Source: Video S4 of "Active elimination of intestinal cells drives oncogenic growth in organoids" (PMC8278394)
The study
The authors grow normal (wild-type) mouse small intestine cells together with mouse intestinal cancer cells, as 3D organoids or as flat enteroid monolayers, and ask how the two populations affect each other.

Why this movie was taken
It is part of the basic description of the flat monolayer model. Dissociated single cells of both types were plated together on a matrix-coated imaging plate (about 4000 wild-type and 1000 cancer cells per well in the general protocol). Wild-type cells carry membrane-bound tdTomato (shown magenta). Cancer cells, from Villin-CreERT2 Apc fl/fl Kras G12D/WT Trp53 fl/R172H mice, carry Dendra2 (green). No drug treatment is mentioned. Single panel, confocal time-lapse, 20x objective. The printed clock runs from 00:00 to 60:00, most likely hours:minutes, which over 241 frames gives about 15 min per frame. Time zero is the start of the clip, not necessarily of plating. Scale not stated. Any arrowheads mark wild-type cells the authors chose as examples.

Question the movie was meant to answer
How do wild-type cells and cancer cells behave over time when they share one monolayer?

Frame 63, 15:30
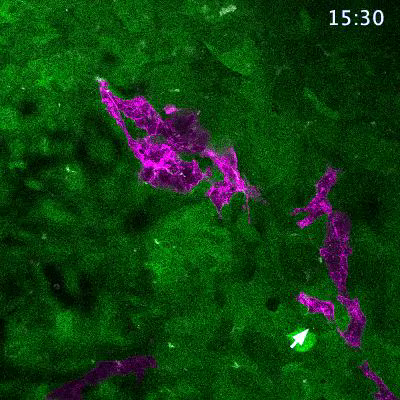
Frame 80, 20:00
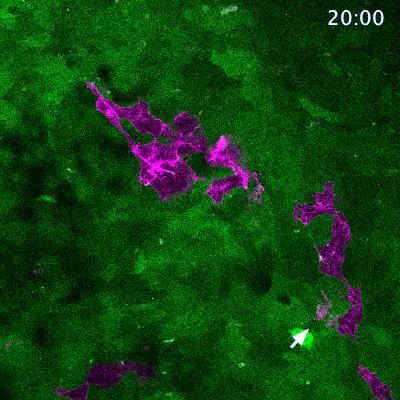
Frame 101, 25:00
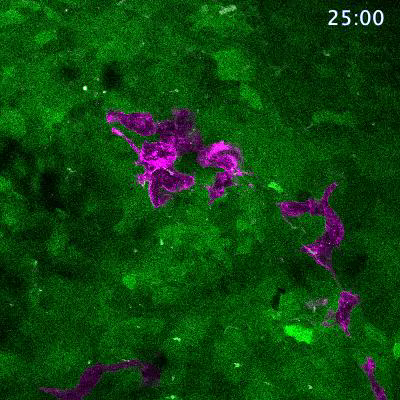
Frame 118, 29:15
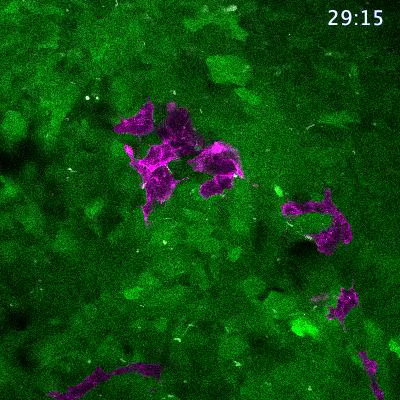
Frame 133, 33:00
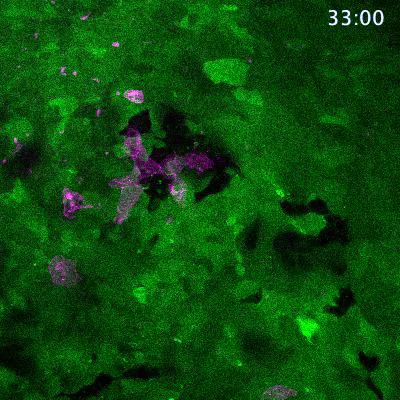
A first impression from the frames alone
Wild-type process tips repeatedly coincide with small Dendra2-free spots. Seen: a small black spot lies at the end of the right part's lower tail at 13:30-15:30. Another lies near the marked cell's arm from 13:30. One opens beside the island's upper tip by about 19:00-20:00, and a dark spot near its old position remains to about 25:30. At 56:30-56:45 the isolated upper cell's process ends at a black dot already present before the process formed. Inference: anchored tips under tension may pull open junctions between cancer cells, retreat may leave slow-filling holes, or wild-type processes may seek existing gaps. The last case favours seeking or pre-existing gaps, the retreating corner favours pulling or slow filling. My notes mention one spot and no pattern.

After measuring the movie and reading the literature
Dark spots at cell tips: mostly chance
Small dark spots in the cancer cell layer are real, but in this one movie they are about as common beside normal-cell tips as elsewhere, and only one of the four named cases is a true tip contact.

What these spots are, and what makes them, cannot be tested here: there is no z-stack, junction label, traction map or second monolayer movie (the three others opened are 3D organoids).

In this movie, islands of normal gut cells shrink inside a sheet of green cancer cells. The first reader saw small dark spots at the ends of normal-cell processes and proposed pulling, slow filling or gap-seeking.

The spots exist, but only one of four named sites is a true tip contact. Above the isolated upper cell lies a sharp hole roughly 9 um across (my scale estimate). It is about 4 px from the cell at f199-201 and 12 px away near f219; a thin process then spans the gap at f223-232 and lets go, and the hole persists. The hole precedes and outlasts the process, and moves away from the cell during contact.

The spot near the marked arm is an older slit that rounded up, stays 17-35 px from normal cells from f28 to f103, and persists after that cell dies. At the lower tail I found only a blurred dark area far from the tip. The corner spot is blurred, lies beside the tip, fades, then darkens again with normal cells 35 px away.

Counting agrees. Of 142 tip tracks, 10 come within 12 px of a strong spot at some time; shifted tracks give 10.7. A mask sensitive to thin processes gives 6 of 99 against 4.6, and 15 of 99 against 11.1 for weaker spots (p 0.087). 559 of 715 strong spots lie more than 20 px from normal cells, where 81% of free area lies.

Some measurements lean the other way. Nearly all density ratios are slightly above 1, with intervals including 1. Places that tips left show a small excess, clear in one of 18 uncorrected tests, and normal-cell edges in general may be mildly enriched. A modest tip excess is therefore not excluded, although vacated ground is on average as green as its surroundings.

The best explanation is chance proximity among common dark spots of mixed origin; that is inference from a missing excess. The paper reports shrinkage and elimination only. Spontaneous holes and protrusive closure are known elsewhere; nothing linking loser-cell tips to holes turned up in six searches. What remains is one tether-like contact, an anecdote. I score it low.

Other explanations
(a) Tips under tension pull junctions open (about 6%). Needs traction and a junction label: cannot be run. For: the corner spot deepens beside the retreating edge. Against: in contact the upper-cell spot moves away from the cell (y 104.5 to 98.6, f223-230); the arm spot does not follow the retreating arm.
(b) Slow-filling holes after retreat (about 9%). For: tip/shift 1.4-2.1 where tips were 6-30 frames earlier; 1 of 18 tests excludes 1, uncorrected. Against: non-tip edges give similar ratios at most lags; vacated pixels are on average as green as surroundings (0.99-1.04).
(c) Wild-type processes seek gaps (about 4%). For: 1 of 4 sites has the spot before the process. Against: places tips will later reach hold no clear excess (0.87-1.26, wide intervals); this spot was already about 4 px from the cell at f199-201, so it may be renewed contact.
(d) Display or processing artefact (about 6%). Methods allow bleed-through correction, smoothing and contrast change; f133 and f214 are discordant and f82 nearly repeats its neighbour. Does not explain spots tracked over tens of frames; focus or height change may explain blurred ones.

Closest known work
Nearest opened: PMC13469578 (passages read), a model of spontaneous holes in one-type monolayers, reviewing MDCK work on soft gels. Same: holes in a confluent layer. Differs: simulation, no competition, no tips.
PMC7810754 (passages): MDCK neighbours extend basal lamellipodia to close extrusion sites. Same: protrusions towards a closing site. Differs: healthy neighbours of a dying cell.
PMC8278394 (source, passages): same movie, shrinkage and elimination, no spots.
PMC8666359 (same group's protocol, passages): has a mixed-monolayer time-lapse (Fig 9B, not viewed) and advises about 20 um z-stacks.
Abstract only: PMC11525174 (monolayer rupture), PMC4309897 (gap closure).
No paper on loser-cell tips and holes appeared in 6 searches. Left as new: one anecdotal tether-like contact.

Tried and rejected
Tip and spot detection at several thresholds and radii with field, edge and shifted controls: the uncorrected loose result (tips 0.094, edges 0.042, field 0.069) suggested enrichment, but tips expose more free area and the corrected ratio includes 1. First tip detector missed the thin upper-cell process; a more sensitive mask and skeleton ends, plus whole tip tracks instead of repeated frames, were then tested with no significant excess. Time-lag test: weak uncorrected hint of spots after tips only. Synthetic recovery. Arm-spot track from f59 in a check slipped off target and was replaced in a check. Radial profiles, vacated-area brightness.

